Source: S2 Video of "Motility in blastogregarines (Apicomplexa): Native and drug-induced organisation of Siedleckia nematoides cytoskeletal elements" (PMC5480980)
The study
The authors examine movement and the cytoskeleton in Siedleckia nematoides, a single-celled apicomplexan parasite from the intestine of the marine polychaete worm Scoloplos cf. armiger, collected at the White Sea. They combine light, electron and confocal microscopy, and treat living parasites with drugs acting on actin or microtubules.

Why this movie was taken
It is part of the basic description of untreated parasites. It shows individuals detached from the host intestine, incubated in seawater without drugs; a separate movie shows attached ones. Single-panel, greyscale transmitted-light microscopy of living parasites; no fluorescent marker or stain is described. The parasite is the elongated cell; the paper does not identify the small round and oval bodies around it. A red clock at the top right, partly cut off, reads 00.00.00 in the first frame and 00.00.40 in the last, probably hours.minutes.seconds (about 40 s). Many frames are repeats. No scale bar is visible, and which cell end is anterior is not labelled.

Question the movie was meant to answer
Do parasites detached from the host tissue move in seawater, and if so, how does the cell body change shape and position over time?

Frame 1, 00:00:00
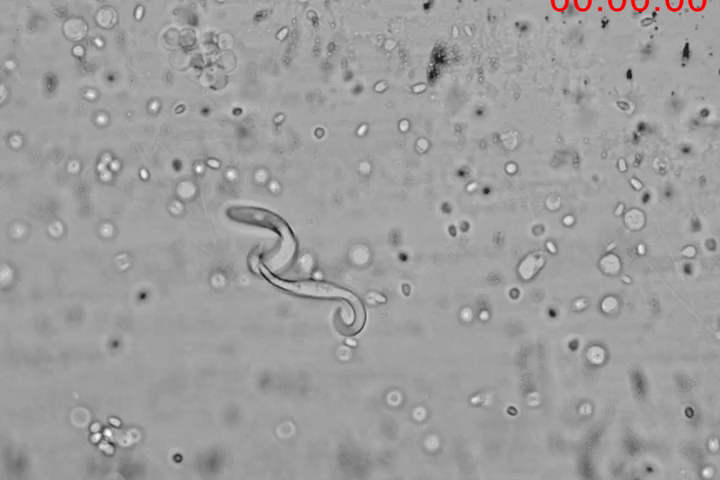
The subject is probably the trophozoite, the feeding stage, of *Siedleckia nematoides*: a long, worm-shaped cell that normally anchors its front end to the host worm's gut epithelium while the rest of its body hangs free in the lumen. Other work shows a three-membrane pellicle over several layers of longitudinal microtubules, with actin and myosin also present. Apicomplexan zoites glide when an actin-myosin motor under the plasma membrane pulls on surface adhesins, whereas *Siedleckia* is known for bending and twisting the whole cell [PMC11500723]. Without host tissue or drugs, this recording tests whether those movements need an anchor, and whether they carry the cell anywhere.

At the start two parasites lie end to end, the tapered end of one overlapping the narrow end of the other, so that they can pass for a single cell with a tight turn in the middle. One is arched into a C and the other is hooked at its free end. Such sharp curves without kinks point to a flexible but elastic cortex. Each cell is broad in one part and narrow in another, probably because a flattened body is twisted partly edge-on. One still frame cannot separate active bending from a resting coil. The surrounding unidentified round and oval bodies can serve as landmarks for measuring displacement.

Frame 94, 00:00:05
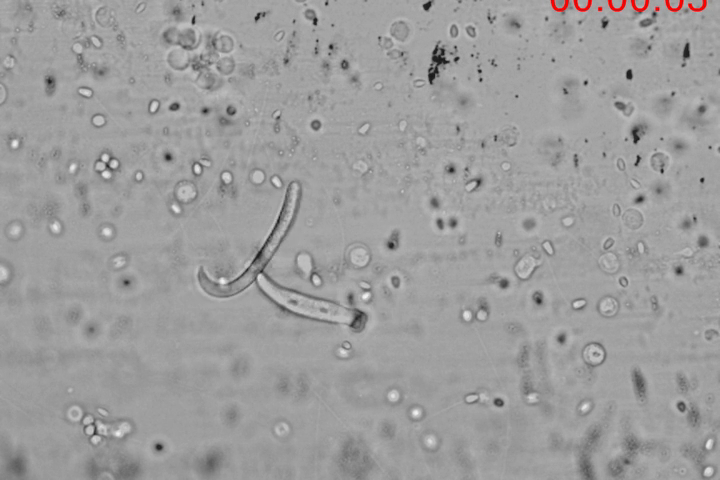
Both parasites bend actively without host tissue, and a clear gap that briefly opens between them shows that each has its own free ends. In less than 4 s the upper cell swings its tapered end from a hook to a trailing arm, folds it under the body, so reversing its curvature, then extends it into a shallow arc back toward the first side. The lower cell unrolls its hook, bends into a deep U, then straightens, leaving its tip folded. Passive recoil could straighten a bend but not build new ones, and the nearby bodies barely shift, arguing against flow.

Each cell looks broad, then narrow, as expected if a flattened body twists about its long axis. Forces in the cortex, probably involving microtubules and perhaps actomyosin, must act unevenly along and around the cell; this movie cannot separate them. Despite bending within a few seconds, both parasites stay beside the same bodies, so little net travel results so far.

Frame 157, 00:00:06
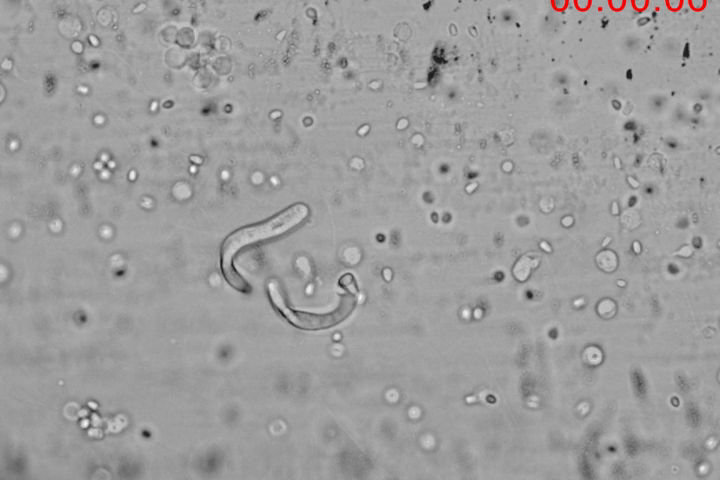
Both detached parasites keep rebuilding their curvature and twist, with bends changing place and sign within fractions of a second. In about 2.5 s the upper cell winds its tapered end into a tight hook, throws it open into a trailing arm, curls it under the body, then partly unrolls it. As it does so, its opposite, blunt half changes from a narrow, dark edge view to a broad face showing elongated inclusions of unknown identity, supporting axial rotation of a flattened body. The lower cell unfolds its tip into a thin tail, twists along its length, then arches and refolds it.

This repeated reversal needs local, switchable forces, perhaps shear between pellicle and microtubules; which motor acts is invisible here. The cells separate as they bend, but stay near the same bodies: thrashing reorients them without clear gliding progress.

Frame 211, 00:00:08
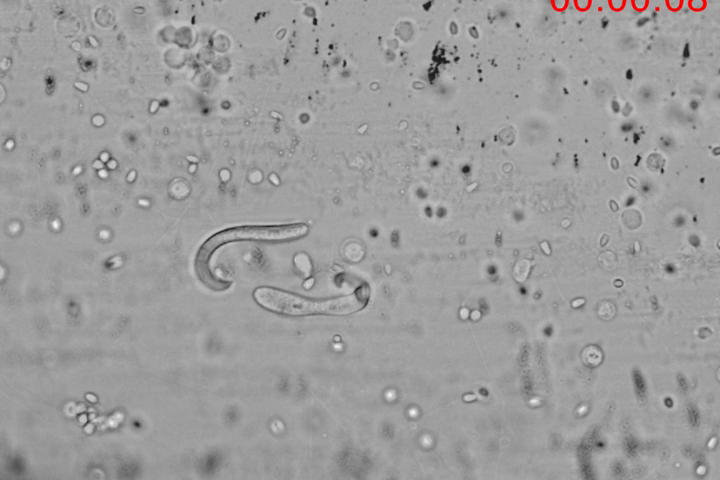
Each parasite's bending now looks partly ordered. The upper cell completes a full reversal in roughly 2 s, bending to one side, curling to the other and bending back. Both times, the new bend shows first at the tapered end while the blunt half is still straight or curved the old way, then involves mid-body. Activation probably spreads from the tapered end, although an axial roll could exaggerate the reversal. The cell looks narrowest in the shallow S between the two curls, consistent with twisting to an edge view.

The lower cell unrolls its tip into an arc, then refolds it with a sharp crease. Meanwhile its blunt half opens from a narrow fold to a broad face with inclusions, too large a change for the slight refocus to explain. One half can therefore untwist while the other tightens, as local control of the cortex would allow.

Both cells stay beside the same bodies. In viscous seawater there is no coasting, so bends that largely undo one another probably give little net thrust.

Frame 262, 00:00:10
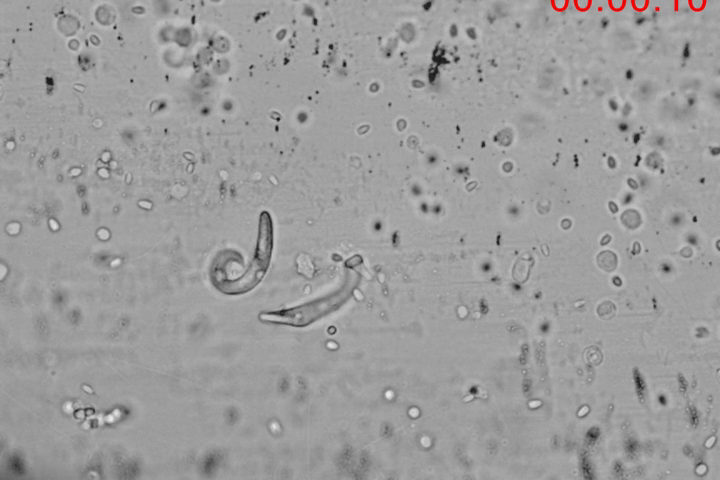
Both detached parasites pass through another bending cycle, and the upper cell supports the idea that activity spreads from the tapered end. It first tightens into a C, then the tapered end swings straight while the blunt half stays arched the old way. The tapered end then hooks to the opposite side as the blunt half straightens, and only afterwards does the rest join a coil of reversed sign. This takes roughly 1–2 s. Cortical force is probably switching sides progressively along the cell, although a body roll could contribute.

The lower cell unfolds its creased tip, its sharp corner softening through an S to a nearly straight body. Its tip then bends over again, while the blunt half abruptly narrows with converging edges, probably twisting edge-on; its apparent shortening therefore need not mean contraction.

The upper cell's blunt end turns by about a right angle and the lower cell tilts too, but both remain among the same bodies: reorientation without clear travel.

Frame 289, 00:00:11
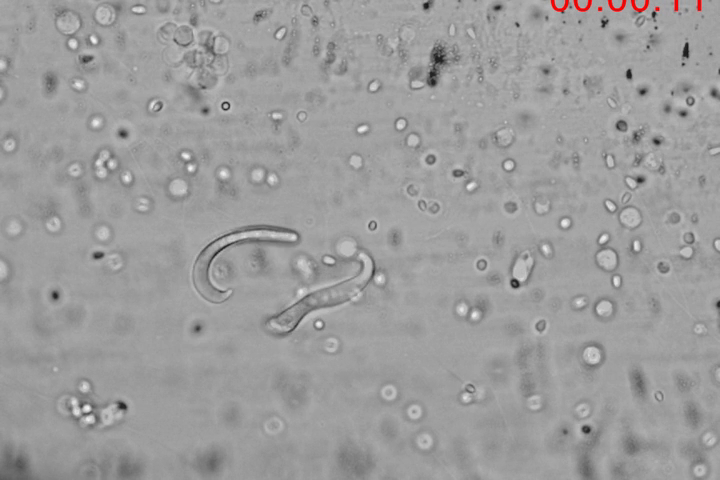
The upper parasite reverses its curvature again, in about a second, and the order once more supports activity spreading from the tapered end. That end first uncoils while the blunt half barely changes, swings outward until the cell is a shallow S, then leads the body into an open C of opposite sign, with the tip starting a new hook. The blunt end turns by roughly a right angle, probably as the counter-reaction of a free cell with no anchor. During the swing the tapered end blurs while the blunt half stays sharp, so the stroke probably leaves the focal plane: bending is three-dimensional, as combined bend and twist would produce.

The lower cell's folded tip changes sides in the same second: it starts doubled back to one side, passes across the body through an end-on view, and finishes as a hook to the other, while mid-body hardly bends. A tip can thus reverse on its own by rolling through the third dimension. Meanwhile this cell's blunt end opens from a narrow edge to a broad, folded margin, probably untwisting or tilting; its later smoother outline coincides with a refocus, so some crease loss may be optical. Both cells remain beside the same bodies, again reorienting without clear travel.

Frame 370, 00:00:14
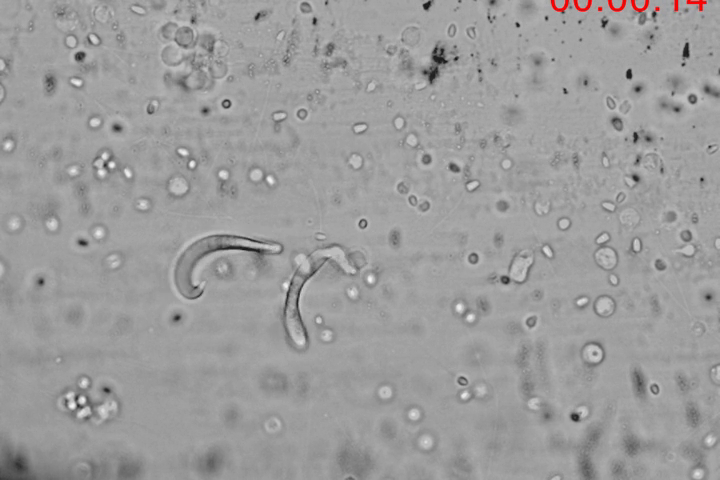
The upper parasite completes a full bending cycle in a little over 3 s. It tightens its C, swings the tapered end out through a narrow S, winds into a near-closed coil of opposite sign, then reopens to almost its starting shape. On the way back, the tapered end has swung out of focus while the blunt half still keeps the old curve, so the return stroke also starts there. This is the fifth tight coil to the same side since the start, spaced almost evenly about 3 s apart, so the cell keeps a steady rhythm rather than twitching at random.

The lower parasite now reverses on a whole-body scale. Its tip curls tightly, straightens and bends the other way before the body follows into a reversed arch, its blunt end swinging by nearly a right angle. Tip-first reversal is thus not peculiar to one cell. Midway, a brief narrow waist separates broad regions, most simply a local twist of a flattened body, although a transient constriction is possible.

The upper cell ends slightly displaced, by far less than its length, and some free bodies shift too. A repeating cycle implies sustained force generation, still without clear travel.

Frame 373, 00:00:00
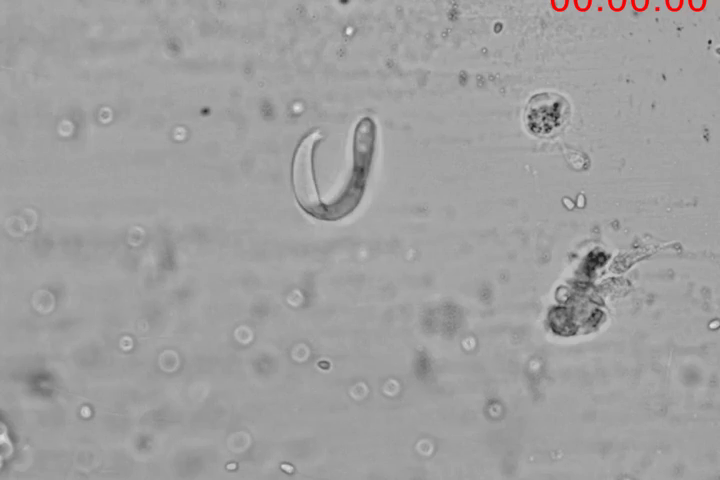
The clock has returned to zero and every surrounding body is different, so this is a new recording, not something the earlier pair did. The movie as a whole is therefore not one continuous observation, and no movement can be measured across this break.

A single detached parasite now lies free, with no second parasite nearby, which removes contact with a neighbour as a possible cause of any bending that follows. Its body is held in a deep U, with the narrow end hooked inward. The blunt arm looks dark and carries two pale inclusions, perhaps nuclei or stored reserves, while the other arm is pale and broad. The cell's margins converge sharply where the two arms meet at the bend, so the flattened body is probably twisted there, showing a different face on each side; a fold is also possible. Bend and twist thus coexist in this cell too, but one frame cannot show whether force is holding this shape. The granular cell and clump nearby, possibly host material, provide new landmarks.

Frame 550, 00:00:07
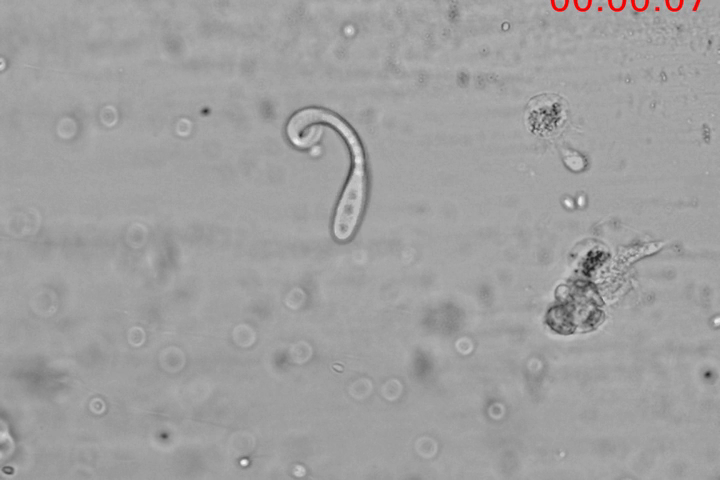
The lone parasite bends rhythmically with no host tissue and no neighbour, so contact with another cell is not needed to drive the movement. Its curl reverses sign three times in about 7 s: the opening U gives way to an opposite hook by 3 s, a C of the original sign at 5 s, then a hook again. Similar hooks recur about 4 s apart, somewhat slower than the 3 s cycle of the earlier upper cell. At both S-shaped transitions the tapered end has already bent the new way while the blunt half keeps the old curve, again suggesting that cortical activation starts at the tapered end.

The cell also twists: its blunt half goes from narrow to a broad club showing a row of inclusions, possibly nuclei, with converging margins at mid-body. Refocusing flips their contrast, so the earlier dark and pale arms may be partly optical. The blunt end swings from pointing one way to almost the opposite, then rocks back and forth by about a right angle, yet the parasite stays among the same landmarks: vigorous bending, little net travel.

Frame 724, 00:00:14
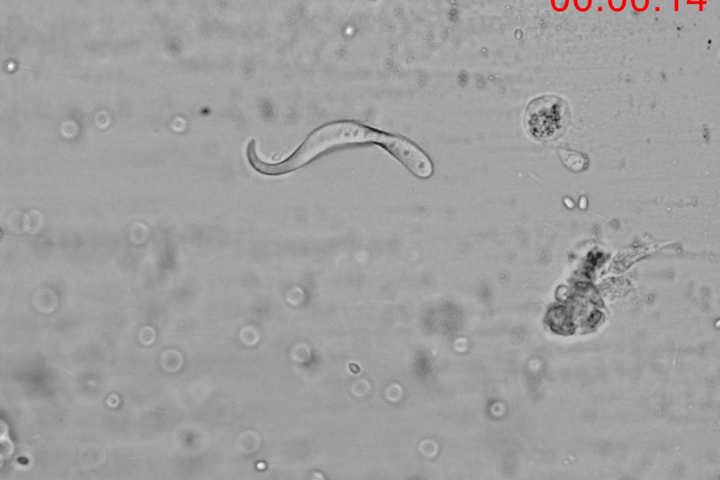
The parasite keeps its tapered end beating, but for most of this interval the body does not reverse: mid-body keeps one curve until the end. The coil straightens within about 1 s, then the tip folds sharply back to the same side. At 10 s the tip hooks the opposite way while the rest keeps its old curve, but the new bend does not spread; instead the folded tip passes across the flat face of the body and by 11 s has joined a C of the old sign. The cell opens into a long arc at 12 s, curls again to the same side at 13 s, and at 14 s the tip has once more hooked the opposite way, ahead of mid-body. Activation can therefore probably stay local or die out along the cell. Stretching out and curling still alternate about every 2 s, so the rhythm continues even when the sign does not change.

Twist sits elsewhere: at 9, 10 and 13–14 s the margins converge in the blunt third, joining a broad mid-body to a differently oriented end, but at 11 s this waist is gone. The row of inclusions stays visible throughout, favouring local rotation of a flattened cell over constriction.

The blunt end swings sideways, but the body's centre barely moves: still no clear gliding.

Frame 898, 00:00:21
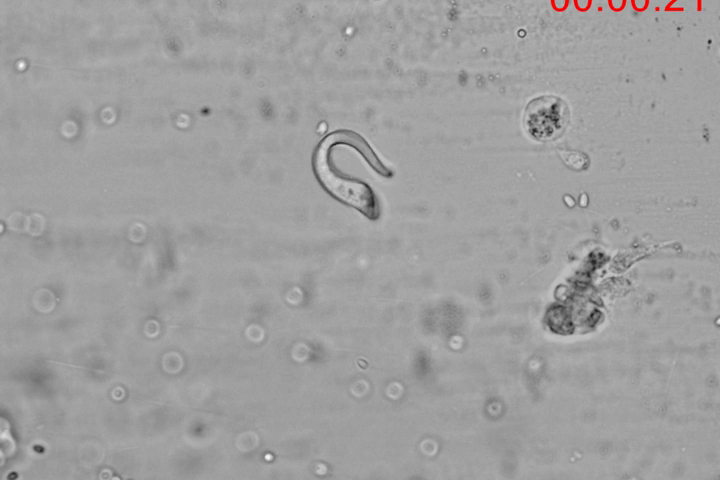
The parasite resumes full-body reversals: the hook begun by the tip at 14 s spreads, and by 15 s nearly the whole cell has curled to that side. It opens almost to full length at 16 s, then its tapered part folds back to the same side. At 17 s the tip bends the other way while mid-body keeps its old curve, and by 18 s the body has followed into an opposite coil. A second full reversal returns it to the first side by 21 s. Bending probably does spread from the tapered end, though not every time.

The tip looks end-on at 19 s, so strokes also leave the focal plane. At 16 s mid-body is broad and the blunt end narrow; about a second later the blunt end is broad and mid-body narrow. That exchange favours local axial rotation over a fixed constriction.

A small particle near the tapered half moves with the cell, perhaps stuck or dragged by local flow; it is not clear evidence of surface gliding. The parasite shifts and reorients slightly beside the same host debris, and some free bodies drift too.

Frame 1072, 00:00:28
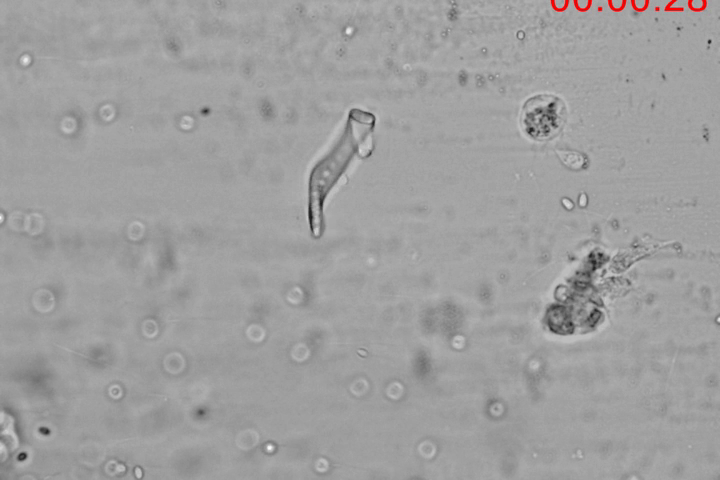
The parasite goes through another reversal cycle, and this time it folds as well as curls. By 22 s its curvature has flipped, and at 23 s the cell unrolls into a long shallow arc. It then folds its tapered half back, and at 25 s the tip hooks the other way while the rest is nearly straight. Mid-body has followed by 26 s, again consistent with activity spreading from the tapered end. The cell springs open into a wide C of the new sign at 27 s and folds again to that side. At 26 and 28 s the turn is a creased, ribbon-like fold with the tip doubled back in another plane, so the shorter outline need not mean contraction. Such folding and recovery within a second suggests a flattened cell with a thin, pliable, elastic cortex.

The blunt third keeps switching between narrow and broad: broad beyond a pinched waist at 24–25 s, narrow at 26 s, broad again at 27 s and narrow at 28 s. Repeated rotation of this part about the long axis is the simplest reading.

Clear gaps separate the small particle from the cell at 22–25 s, so it is not firmly stuck; the strokes probably stir it through the water. The parasite still stays near the same host debris.

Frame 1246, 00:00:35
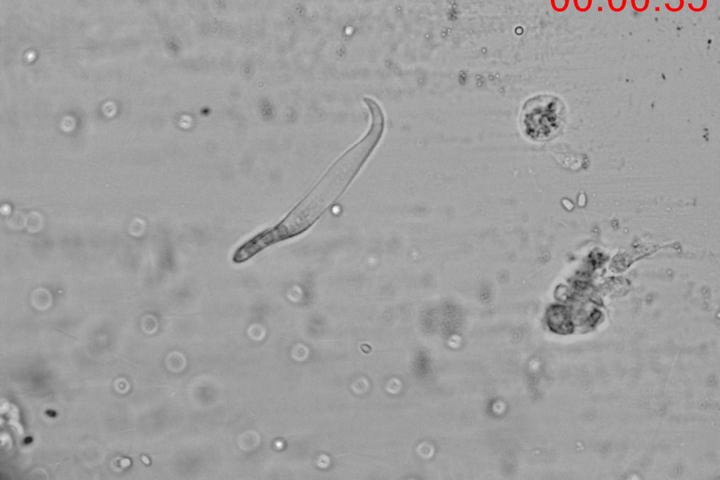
The parasite passes through two more reversals and stretches almost to its full length between them, showing how compliant yet elastic its cortex is. It has unfolded by 29 s, and its tip already bends opposite to the earlier fold; by 30 s the whole cell is coiled in the tip's direction, again as if activation spreads from there. The blunt end swings about a right angle during this stroke and back by 31 s, probably the reaction of an unanchored body.

The cell opens out at 31 s, then its tip folds back to the same side and the whole outline foreshortens by 32 s as the blunt end tilts out of focus. At 33 s it springs to nearly full length with the tip hooking the opposite way, and within half a second it is in nearly the same creased fold as at 28 s. By 35 s it is long and slender again, its tip hooking back the other way. Recovery of length within a second supports folding and out-of-plane tilt, rather than contraction, as the cause of the shorter outline.

The blunt third is broad at 29–30 s but narrow from 31 s beside a broad mid-body, as local twisting predicts. The free particle shifts to and fro beside the cell, probably stirred by its strokes; the parasite's own displacement remains under one body length.

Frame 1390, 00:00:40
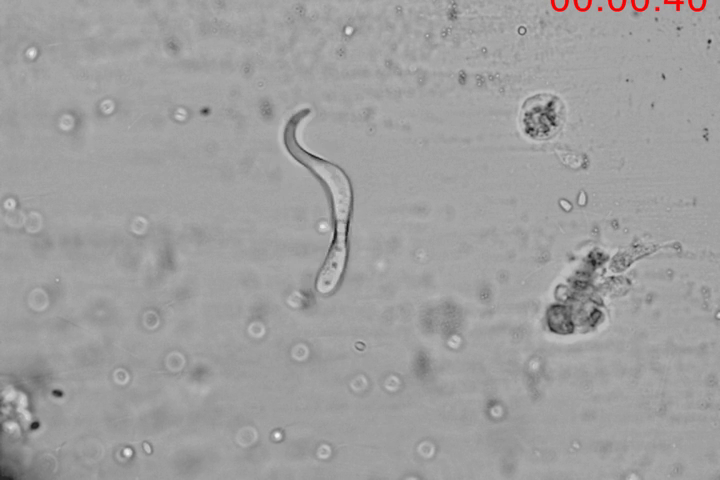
The parasite is still bending vigorously, but its strokes now fall mostly on one side. Its tip folds back at 35 s and extends at 36 s. At 37 s the tip hooks sharply to the opposite side, but mid-body keeps bending the old way; the folded tip passes across the flat face of the body and by 38 s has joined a tight coil on the original side. The reversed hook did not spread, again suggesting that activation can fade along the cortex while the tip rolls round in the third dimension. An open C and another same-sided hook follow. By 40 s the tip bends the other way while mid-body keeps its old curve, the usual start of a reversal.

The blunt third's waist disappears at 37–38 s, leaving a smooth, broad outline, and returns at 39–40 s. This rules out a fixed constriction and fits a reversible twist.

The parasite turns considerably beside the same stationary debris but travels little: over the whole recording its centre shifts by only about a sixth of its length, no more than some free bodies drift. Detached parasites therefore sustain bending and twisting without host anchorage, with no clear gliding in these short recordings; the motor itself remains unseen.

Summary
*Siedleckia nematoides* moves by reshaping its whole cell. Its flexible, elastic cortex bends and twists under forces that switch sides and vary along the body. Other work shows longitudinal microtubules, actin and myosin there, but the motor is invisible here. The movie joins two recordings. In the first (clock 0–14 s), two detached parasites curl, unroll and reverse; the upper one coils to the same side about every 3 s. In the second (0–40 s), a lone parasite reverses three times by 7 s, keeps mid-body curved one way until 14 s while its tapered end beats, reverses fully again by 15, 18 and 21 s, folds like a ribbon at 26–28 and 33–34 s, and starts another reversal at 40 s. Throughout, it stretches to nearly full length about every 2 s. New bends usually show first at the tapered end, then in mid-body. In the companion movie of attached parasites the narrow, clear end is fixed to the host and the free end carries the inclusions, so the tapered end is probably the anterior, attachment end. Shifting broad and narrow regions probably reflect twisting of a flattened body.

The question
Yes: detached parasites move vigorously in seawater, so neither a host anchor nor a neighbour is required. The movie answers this clearly for shape. The paired cells are recast between 0 and 8 s, and the lone cell passes from a U at 0 s to a tight C at 21 s and a shallow S at 40 s. Position is answered only partly. The lone cell reorients strongly, but in 40 s its centre shifts only about a sixth of its length against stationary host debris, no more than some free bodies drift, with no clear gliding. Three cells, short recordings, no scale bar and a single focal plane leave slow or rare travel, and the third dimension, unresolved.

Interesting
1. Reversals usually begin at the tapered, probably anterior, end, as at 17–18 and 40 s. Some fail: at 10–11 and 37–38 s the lone cell's reversed tip folds across the body and rejoins the old curve. Cortical activation may spread as a conditional wave, perhaps calcium-controlled. Fairly sure of the order; the mechanism is a guess. Test with high-speed curvature tracking, calcium imaging, and local drug application.

2. A waist recurs in the lone cell's blunt third, absent at 11 and 37–38 s but back by 13 and 39–40 s. It could be a preferred twisting site with different cortical organisation. Sure it is reversible, less sure it is twist. Test with fast three-dimensional imaging, then tubulin labelling and electron microscopy at that level.

3. A free particle beside the lone cell is pushed to and fro and ends more than half a body length from its start, farther than the cell itself. In the gut, bending might stir fluid and renew nutrients at the parasite's surface rather than propel it. The stirring is probable, though drift contributes; the function is speculative. Test with tracer beads around attached and detached cells, and nutrient uptake with and without movement.

